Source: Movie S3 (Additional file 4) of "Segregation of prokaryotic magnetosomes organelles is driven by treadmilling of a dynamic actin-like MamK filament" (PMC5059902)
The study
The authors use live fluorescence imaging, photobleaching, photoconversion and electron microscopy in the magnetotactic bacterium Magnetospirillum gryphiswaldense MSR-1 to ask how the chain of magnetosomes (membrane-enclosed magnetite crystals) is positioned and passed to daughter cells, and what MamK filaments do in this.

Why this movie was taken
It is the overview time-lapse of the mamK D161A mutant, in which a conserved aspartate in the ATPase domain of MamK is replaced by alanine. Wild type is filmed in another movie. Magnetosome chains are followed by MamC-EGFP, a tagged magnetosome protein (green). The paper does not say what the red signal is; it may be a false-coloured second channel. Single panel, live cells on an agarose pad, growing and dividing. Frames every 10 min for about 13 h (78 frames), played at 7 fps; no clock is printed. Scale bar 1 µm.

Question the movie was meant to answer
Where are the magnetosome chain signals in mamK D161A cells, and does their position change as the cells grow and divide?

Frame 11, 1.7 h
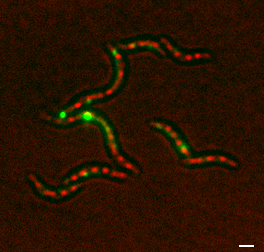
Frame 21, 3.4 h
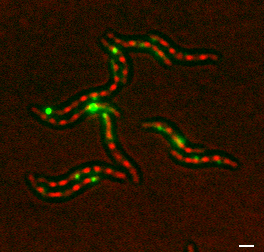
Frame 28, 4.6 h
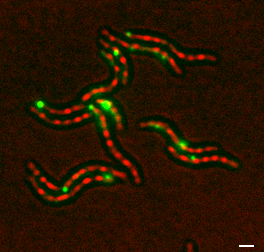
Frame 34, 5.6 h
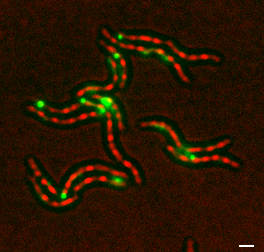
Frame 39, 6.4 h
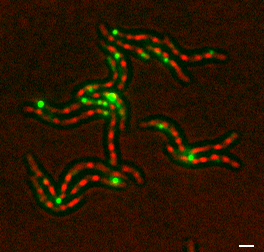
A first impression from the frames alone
Magnetosome foci act as fiducial marks and suggest unequal elongation along the cell. Seen: between 1.7 and 3.4 h the isolated cell's focus stays about 2.7 µm from the old pole, while its distance to the new pole grows from about 0.7 to almost 2 µm. The largest focus goes from about 0.7 to 2.5 µm from its new pole. Another focus stays about 1.4-1.5 µm behind an advancing tip for hours, so that segment barely lengthens. Inference: with evenly dispersed growth both arms should lengthen in proportion. Growth confined to a zone on the new-pole side, or at the future septum, fits better. If foci are truly static, this mutant offers an accidental map of the cell-wall growth zone, which the movie was not made to study.

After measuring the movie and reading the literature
Early growth beyond a stalled magnetosome spot
In two of three measurable daughter cells of a mutant magnetic bacterium, a magnetosome spot kept its distance from the old cell end for one to two hours while the part towards the new end doubled or tripled; later the old side lengthened as well, and whether this reflects a growth zone or a slowly drifting spot is untested.

The test that this idea needs, labelling of new cell wall, cannot be run on these movies. What follows is about distances between magnetosome foci and cell ends; a growth zone is an inference.

When a rod-shaped bacterium lengthens, a mark fixed to its wall shows where new wall goes in. The first reader proposed that the stalled chains of mamK D161A are such marks and point to growth on the new-pole side.

Early in the cycle the observation holds in 2 of the 3 cells that have an internal focus and a known old pole. In the upper isolated daughter the old arm went from 2.83 to 3.03 µm while the new arm went from 0.70 to 2.23 µm (frames 11-24); in a cell of the lowest group, 2.80 to 3.07 against 1.17 to 2.30 µm (frames 10-17). The third cell shows the opposite: its old arm lengthens and its new arm stays near 2 µm, though its focus appears too late to test the first hour.

Later the asymmetry is gone. In the last third of each track the old arm takes its proportional share, and over the whole track of the lowest-group cell there is no asymmetry at all (0.57 against 0.60). Two polar foci stay 0.2-0.43 µm from the new pole while their cells lengthen, so the tip itself seems not to extend. The largest focus is saturated and soon lies in a cell with two young ends.

Early growth on the new-pole side is my preferred reading, by a small margin. Even growth plus a slow drift of the focus to midcell would look the same. The drift needed, 9-10 nm/min, is at or just above the 3.6-9.3 nm/min reported for this mutant. A stiff filament anchored at the old pole is a third possibility. A second focus in the first cell stayed put in frames 15-25, but not before. Granules gave conflicting answers.

No other movie replicates it. In S2 the measured mutant cell barely grows. In wild type, 3 of 3 chains approach the old pole, true movement that growth cannot produce.

The paper already says of this movie that chains were static during 'previously described asymmetric cell elongation'. Fig. 1 and Fig. S1 plot displacement and velocity, not the two arms. Elongation from midcell towards the new pole is known in other alphaproteobacteria. My searches found no such map for Magnetospirillum, but the cited 2011 paper could not be opened.

What is left as new is small: arm lengths in a few cells and a change to proportional growth. Pulse labelling with fluorescent D-amino acids would decide.

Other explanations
1. Evenly dispersed elongation with the focus drifting towards the old pole until near midcell. About 38%. For: drift needed is about 9 (UD) and 10 nm/min (BU), beside 3.6-9.3 nm/min reported for this mutant; in both cells the phase ends with the focus at about 0.57 of the length, and arm growth is proportional afterwards; wild-type chains do move so. Against: UD's two foci would have to drift together in frames 15-25; the 2 polar foci do not drift.
2. Foci held by a stiff MamK D161A filament anchored at the old pole, so constant distance reports the filament. About 8%; not excluded, no filament is imaged in this movie.
3. Measurement artefact. Under 5% for the early phase: the effect is 1.1-1.5 µm, frame-to-frame scatter 0.1-0.2 µm. It does limit UD frames 31-46 (glow shared with the neighbour), BU frames 22-26 (length jumps) and the saturated largest focus.
4. New magnetosomes added beside a focus shift its centre; possible, and the paper invokes de novo synthesis at chain ends.

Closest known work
Nearest: PMC5059902 (source, opened). Same strain and movie; says chains are static during asymmetric elongation. Left as new: arm lengths per cell and the change to proportional growth.
PMC12130487 (opened, passages): Asticcacaulis excentricus and Rhodobacter capsulatus elongate from midcell towards the new pole, by wall labelling; other species, direct label; no hit for Magnetospirillum in my search of it.
PMC5550748 (opened, passages): AMB-1 chains stay static through division; no growth map in what I read.
PMC6414705 (opened, passages): PopZ bipolar in MSR-1, contrasted with new-pole growth in Agrobacterium; no growth-zone map in what I read.
PMC11369160 (opened, passages): elongasome and curvature in Rhodospirillum rubrum; no new-pole zone in what I read.
PMC6107284, PMC7822825 (abstracts only): new-pole growth in Sinorhizobium.
Katzmann et al. 2011 (ref. 19): not found by my search, NOT opened; what it shows on elongation is unverified.

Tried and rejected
Red granules as independent marks: in TR, granules at 0.27 and 1.00 µm from the old pole end at 0.26 and 1.03 while the cell grows x1.77, but in LD they follow the length, in BL and BU some do, and in UD they look fixed from the new pole too. New granules appear and links between frames alias; not used.
Window correlation: displacement rises from old to new end but is underestimated near the tip, so it cannot tell a zone from uniform stretch.
Correction: a check gave a wild-type arm of 2.3 to 1.4 µm from a crop that cut off the cell end. Re-measured uncropped in a check: 2.33 to 1.80; the other two chains 2.27 to 1.67 and 1.60 to 1.00 µm.
A check stopped with an error before LD's last third; LD's other thirds are too noisy to use. A check failed and was rerun as a check.
TM: a focus stays at about 2.3 µm from one end in frames 19-28, but identities and pole ages are uncertain; not counted.

